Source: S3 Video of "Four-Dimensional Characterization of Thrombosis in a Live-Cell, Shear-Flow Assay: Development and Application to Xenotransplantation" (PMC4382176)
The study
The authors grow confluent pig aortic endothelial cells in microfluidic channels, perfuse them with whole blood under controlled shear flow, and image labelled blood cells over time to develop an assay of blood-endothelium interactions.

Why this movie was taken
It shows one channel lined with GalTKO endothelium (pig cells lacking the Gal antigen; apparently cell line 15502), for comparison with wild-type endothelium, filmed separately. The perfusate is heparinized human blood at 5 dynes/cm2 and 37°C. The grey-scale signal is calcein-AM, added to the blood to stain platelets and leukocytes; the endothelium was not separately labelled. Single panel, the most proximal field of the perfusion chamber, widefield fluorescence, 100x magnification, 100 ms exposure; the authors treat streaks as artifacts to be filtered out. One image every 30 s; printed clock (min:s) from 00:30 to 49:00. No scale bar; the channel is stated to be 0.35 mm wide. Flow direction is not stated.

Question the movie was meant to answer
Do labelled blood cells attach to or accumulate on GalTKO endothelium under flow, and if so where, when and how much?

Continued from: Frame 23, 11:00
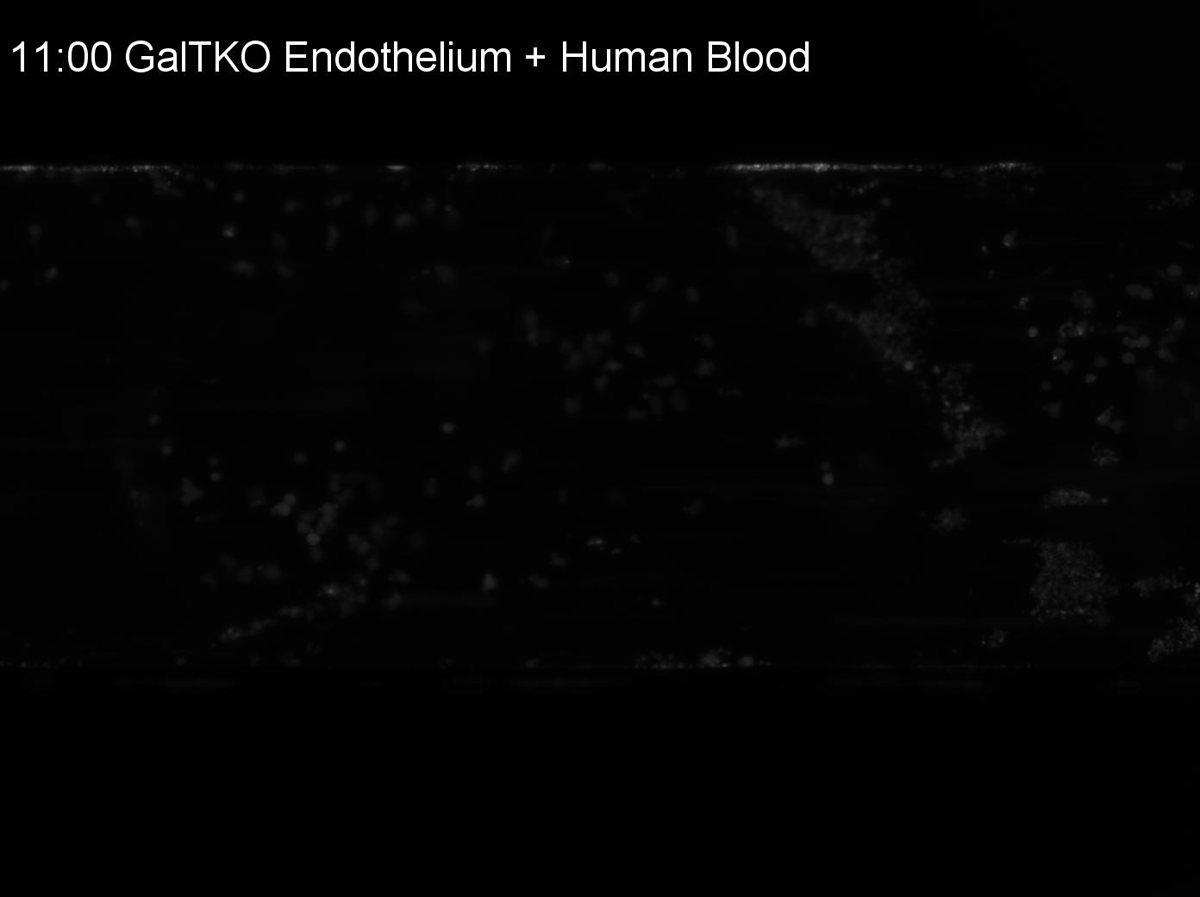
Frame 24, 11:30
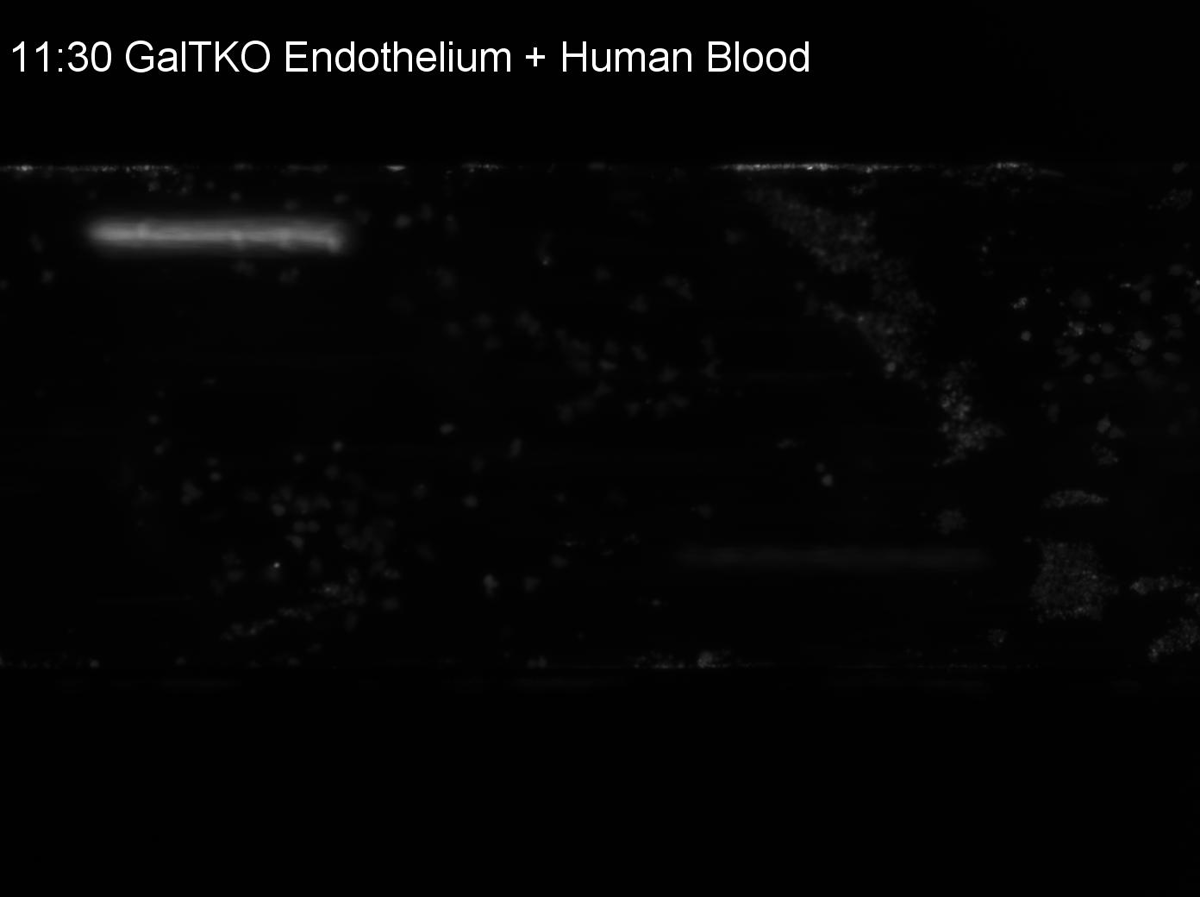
Blood is carrying another large calcein-bright body past the endothelium, and the lining does not visibly capture it during the exposure. It smears over roughly 180 µm in 100 ms, so it travels at about 1.5-2 mm/s if the channel width sets the scale. Its breadth and several internal bright lines suggest multiple cells moving together, strengthening the 10:00 idea of circulating aggregates. Whether these formed in the blood, upstream on the endothelium or in the tubing remains unknown. Attached leukocytes still show beneath and beside its path, near their 11:00 positions, so its passage has not obviously stripped them away.

In mid-channel, a tight knot of leukocytes loosens into smaller groups, while several neighbours hold their places. This again fits integrin-based crawling after capture, although exchange with flowing cells could contribute. The slanting platelet patch keeps its bridge and the largest patch its outline, so firm platelet adhesion is essentially steady over these 30 s.

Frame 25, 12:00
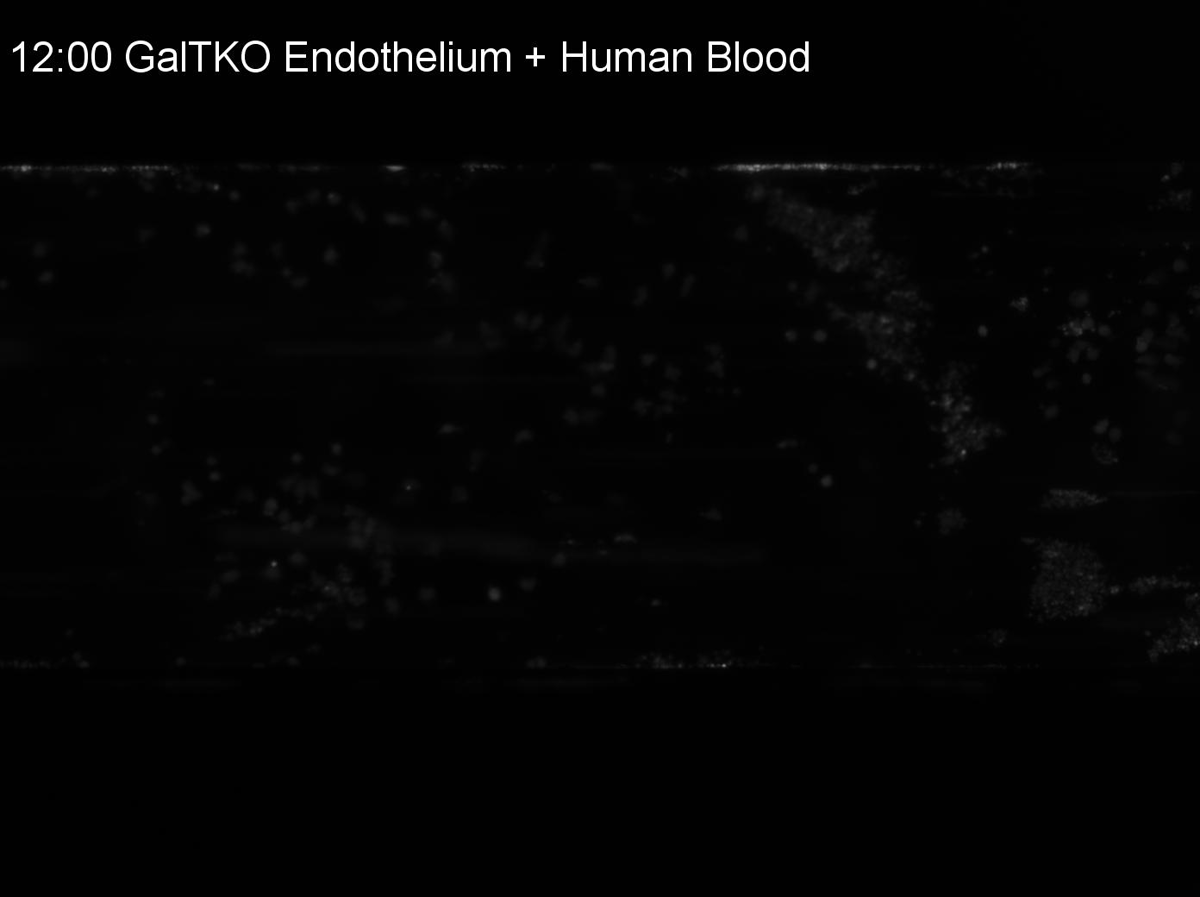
The leukocytes beneath the passing body stayed attached, so the bond between these cells and the endothelium withstood the encounter. With its track clear, most of the cells that showed within or beside it at 11:30 sit within about a cell width of their earlier places, and the body left no visible clump. This supports the 11:30 reading that it neither adhered nor stripped cells away.

Attachment still permits movement: in the dense group toward the opposite side wall, a compact knot loosens into a curved chain while a neighbouring trio and several single cells hold position. The shifts are only a few micrometres to about a cell diameter in 30 s, fitting slow integrin-based crawling, though one-for-one exchange is possible. The slanting and largest platelet patches keep their outlines, so platelets show no clear net growth in this interval, while new dim streaks confirm that blood is still flowing.

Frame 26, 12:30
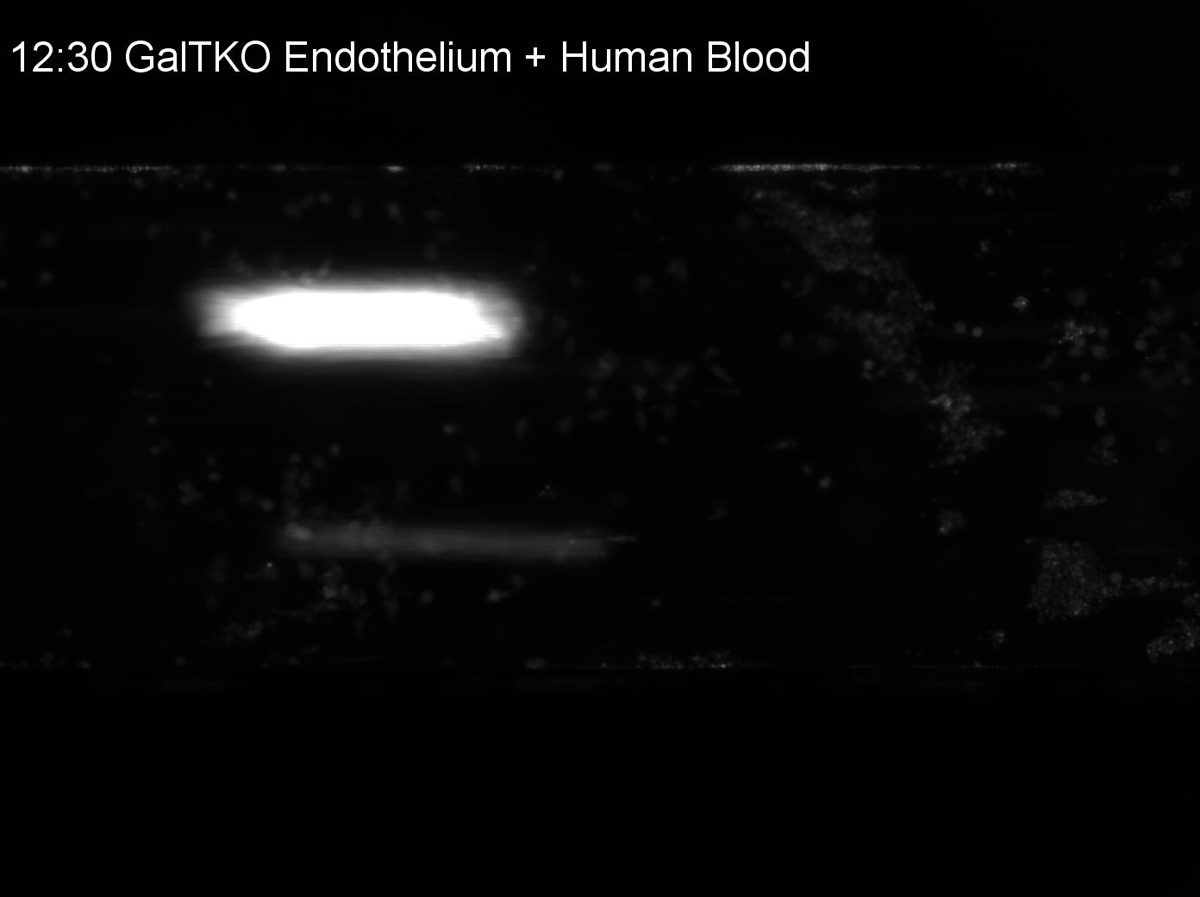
Blood is carrying a far larger calcein-rich mass than those of the last few minutes past the endothelium. Even smeared over 210-240 µm, it saturates the camera, while attached cells barely show, so it probably contains many dye-loaded cells. If the channel width sets the scale, it moves at roughly 2 mm/s and is up to about 50 µm wide, though glare exaggerates that. A platelet-leukocyte aggregate held by P-selectin and PSGL-1 is plausible, since heparin does not stop platelet activation, but its origin is unknown and the cells beneath are hidden.

Elsewhere, leukocytes mostly keep their hold. In the dense group, several stay in place while one shifts about 10 µm. A leukocyte that carried a bright granule at 12:00 apparently keeps its place without it, while a dim, irregular leukocyte about 95 µm away, already there at 11:30, now shows a similar granule. These look like two stationary cells whose bright granules, perhaps bound platelets or dye-rich vesicles, come and go, rather than one rolling cell. The platelet patches keep their outlines.

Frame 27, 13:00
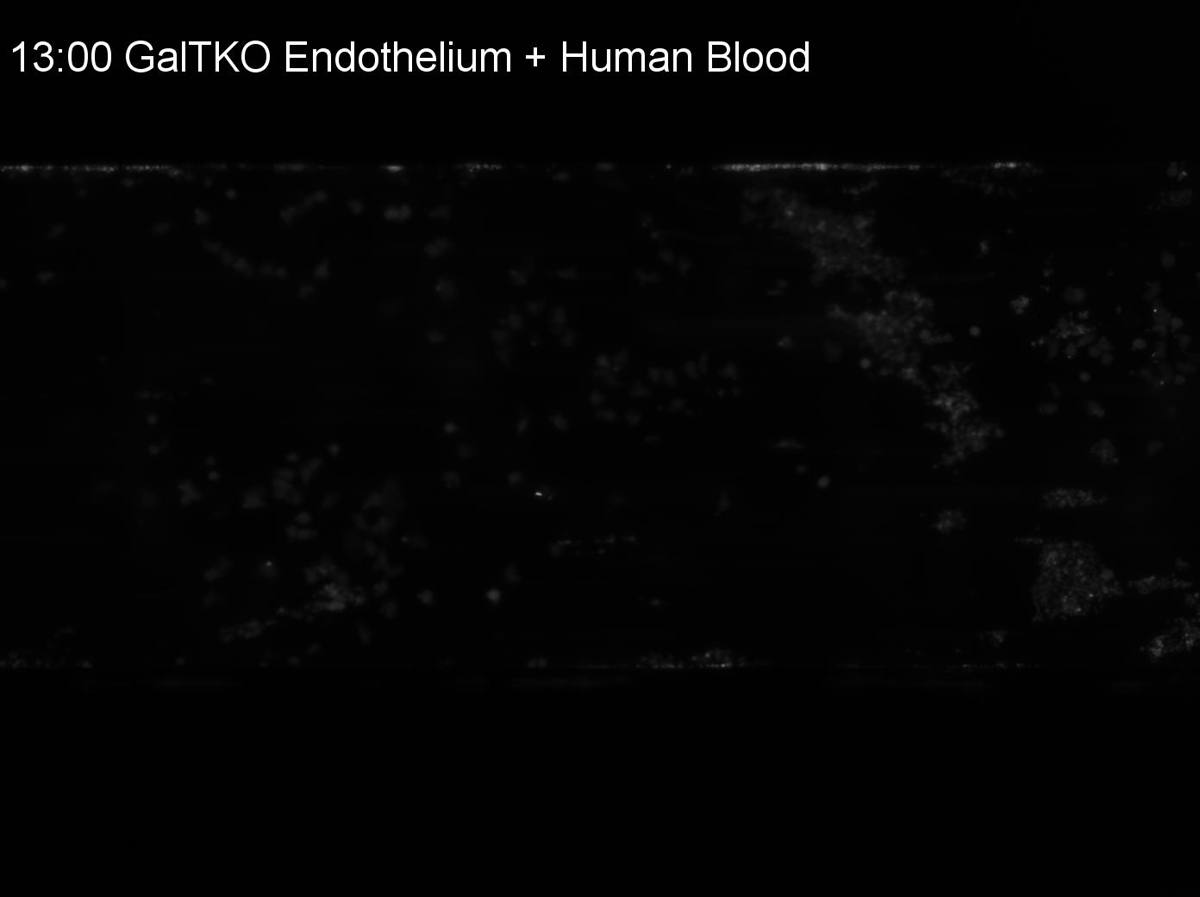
The endothelium let the large calcein-rich mass pass without retaining a visible clump. The track it covered is sparsely occupied now, although hidden cells cannot be counted as lost or kept. Leukocytes along the track's edge and in the dense group remain, several within a few micrometres of their 12:30 positions, so their integrin-based hold probably withstood nearby flow disturbance. Others shift by up to about 10 µm or lengthen, fitting slow crawling. The two granule-marked leukocytes beside or within this group also stay within about 8 µm, as arrested cells should.

Within the dense group, a granular clump has become fuller, possibly platelets joining or bridging the leukocytes through P-selectin and PSGL-1. A broken granular line lies nearby along the flow axis. Its separate foci occupy nearly the same places as at 11:00 and 12:00, before a streak partly hid them, so it is probably a small platelet foothold that has held for about two minutes. The slanting and largest platelet patches keep their outlines.

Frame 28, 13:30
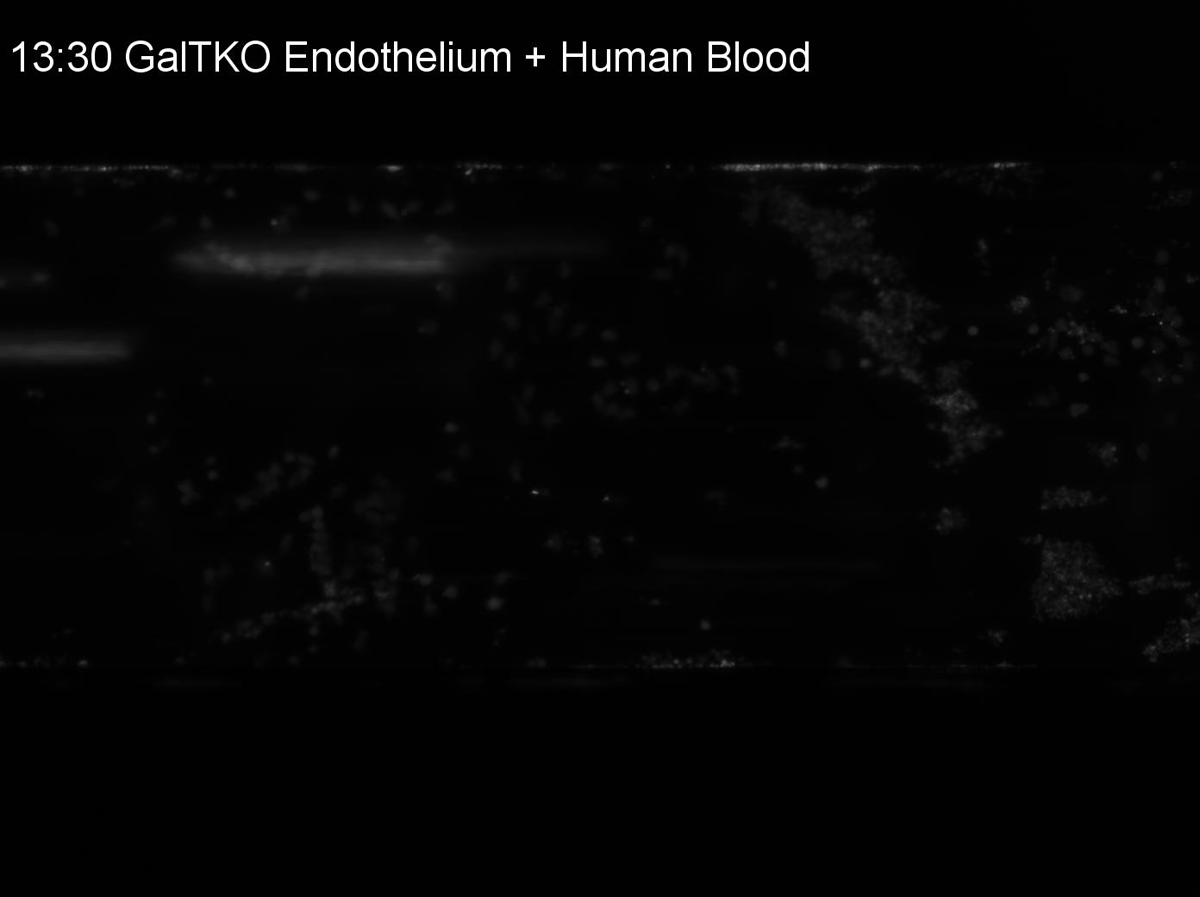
The endothelium still holds the dense leukocyte group firmly, but the group is reorganizing, and some of its cells now line up across the flow. About five rounded cells form a column roughly 50 µm long, joining two or three leukocytes to the granular clump where a gap lay at 13:00. Shear should string cells along the channel, so crawling and new capture beside attached cells probably built it, perhaps guided by an endothelial border. Nearby, a knot stretches into an oblique chain by shifts of roughly 10 µm, while several single cells, including the granule-marked ones, stay put.

The broken granular line beside the group has gathered into three compact foci along the same stretch of lining, so it persists as a small, patchy foothold, probably platelets held by αIIbβ3 with leukocytes among them. Two more bright bodies pass, one at about 2 mm/s if the channel width sets the scale. Leukocytes of a curved chain near the side wall still show within its streak, so they remain attached. The slanting and largest platelet patches keep their outlines.

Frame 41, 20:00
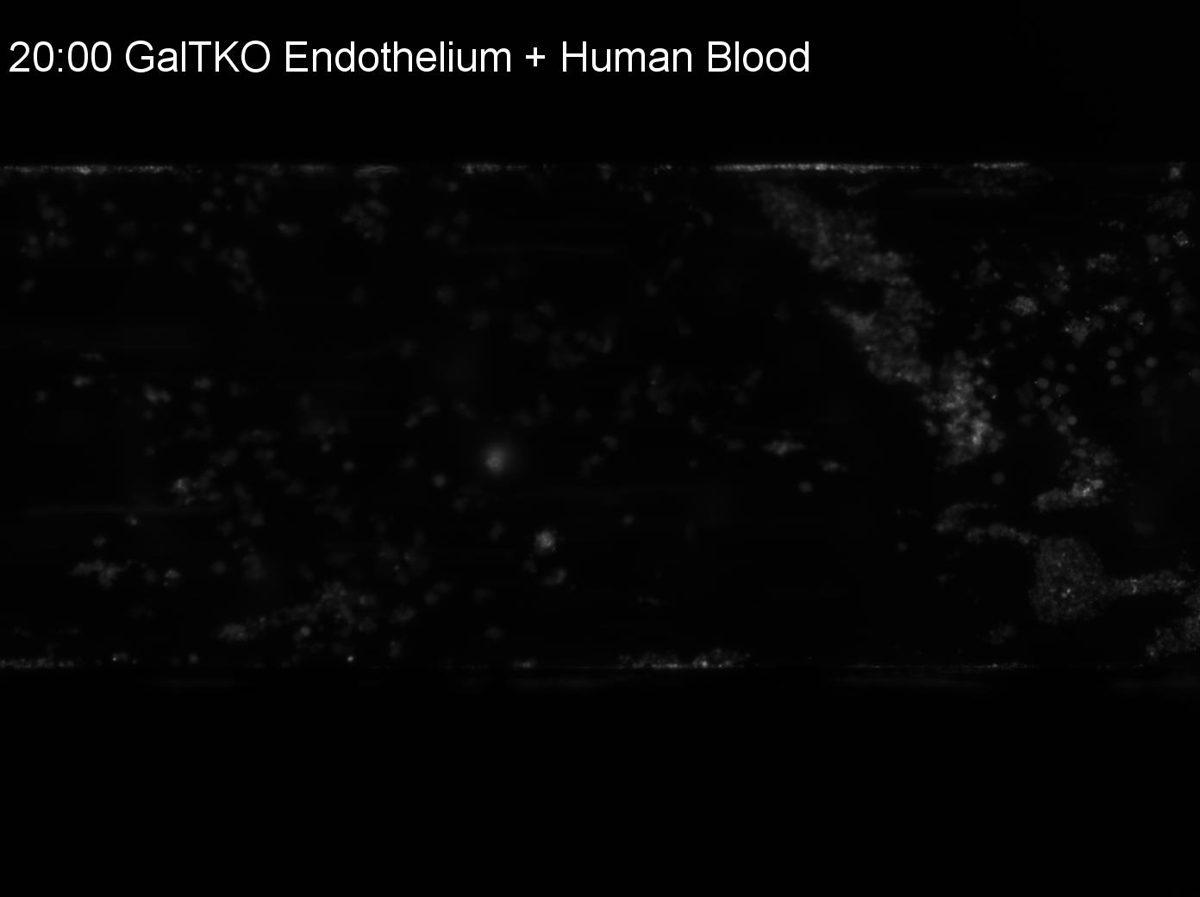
Leukocytes are colonizing lining that was sparse at 13:30, while platelets extend and join their footholds. Leukocytes appear in the stretch between the dense group and the opposite side wall, some still near their 17:00 positions, and more gather by that wall. The dense group spreads out. Its cross-flow column was gone by 14:30, so it was a passing arrangement of crawling cells. Another saturating mass passed at 15:30 without leaving a visible clump.

The column and granular patch at the slanting patch's end fuse and roughly double in brightness, more than the slanting patch itself, probably by layering through αIIbβ3. Between them and the largest patch a small clump grows into an oblique band, and the largest patch gains thin granular strands toward neighbouring deposits, perhaps along endothelial borders or exposed matrix.

In mid-channel, the small granular line thickens from about 17:30, then contracts within 30 s into one bright clump by 19:00, as platelet contraction would do. Nearby, a haze faint at about 17:30-18:00 brightens steadily to 20:00. A defocused, held aggregate projecting into flow would fit, as would cells on the opposite wall.

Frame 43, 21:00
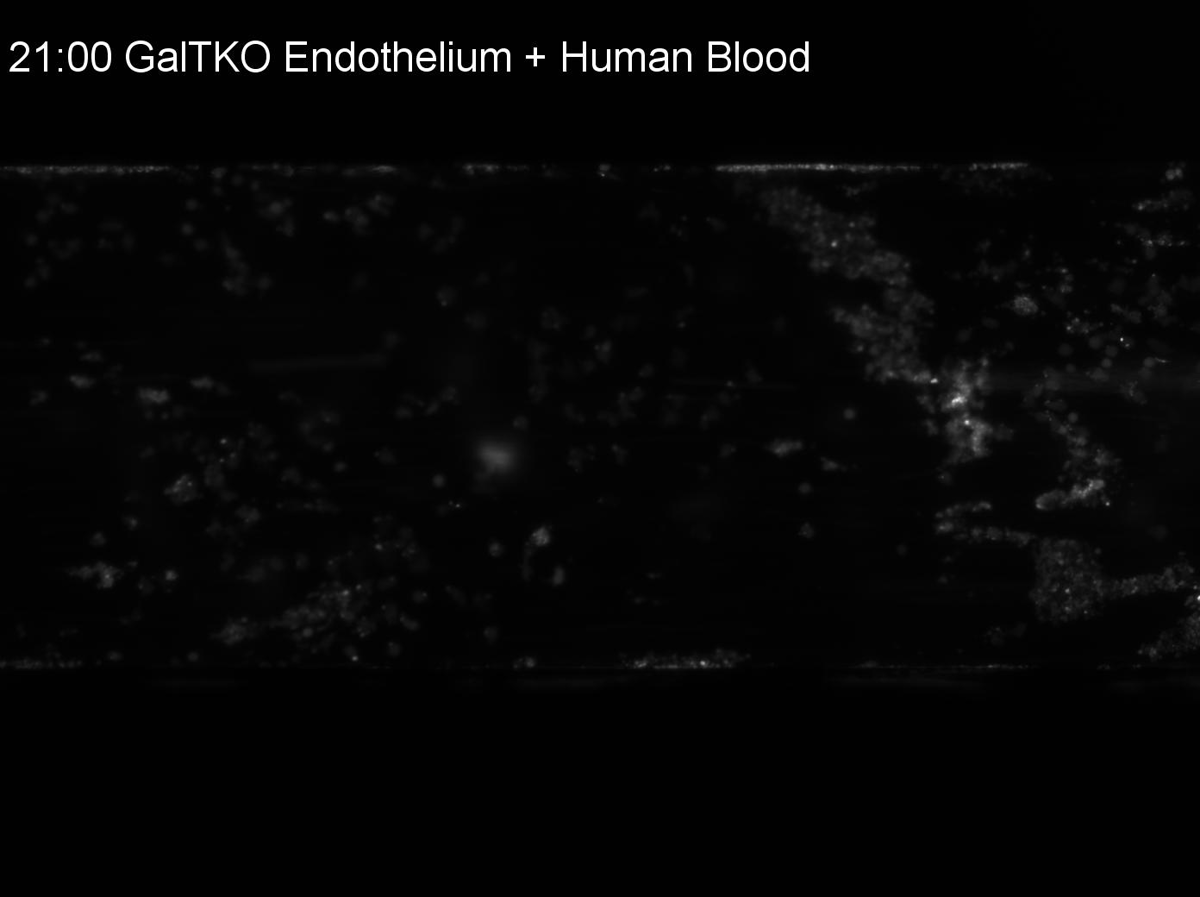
Platelets in the joined deposit at the slanting patch's end are building brighter, probably thicker foci rather than covering new lining. Two compact bright spots appear there by 20:30 and remain at 21:00, so they have held against flow for at least 30 s, and a third marks the edge facing the slanting patch. Newly captured dye-rich platelets or leukocytes could explain the abrupt start, probably through αIIbβ3 or P-selectin-PSGL-1. Platelet contraction is also possible, since the surrounding deposit looks somewhat more compact and clumped by 21:00. The largest patch and its strands hold steady.

The mid-channel haze stays in place, brightens and broadens, which supports a held, out-of-focus aggregate over a passing one, though cells on the opposite wall remain possible. Nearby, the granular clump that had condensed by 19:00 keeps its bright core in almost the same place, while a short curved tail of cells trails from it, so this small platelet-rich deposit is holding. Leukocytes beside the patches keep rearranging, with no clear net gain.

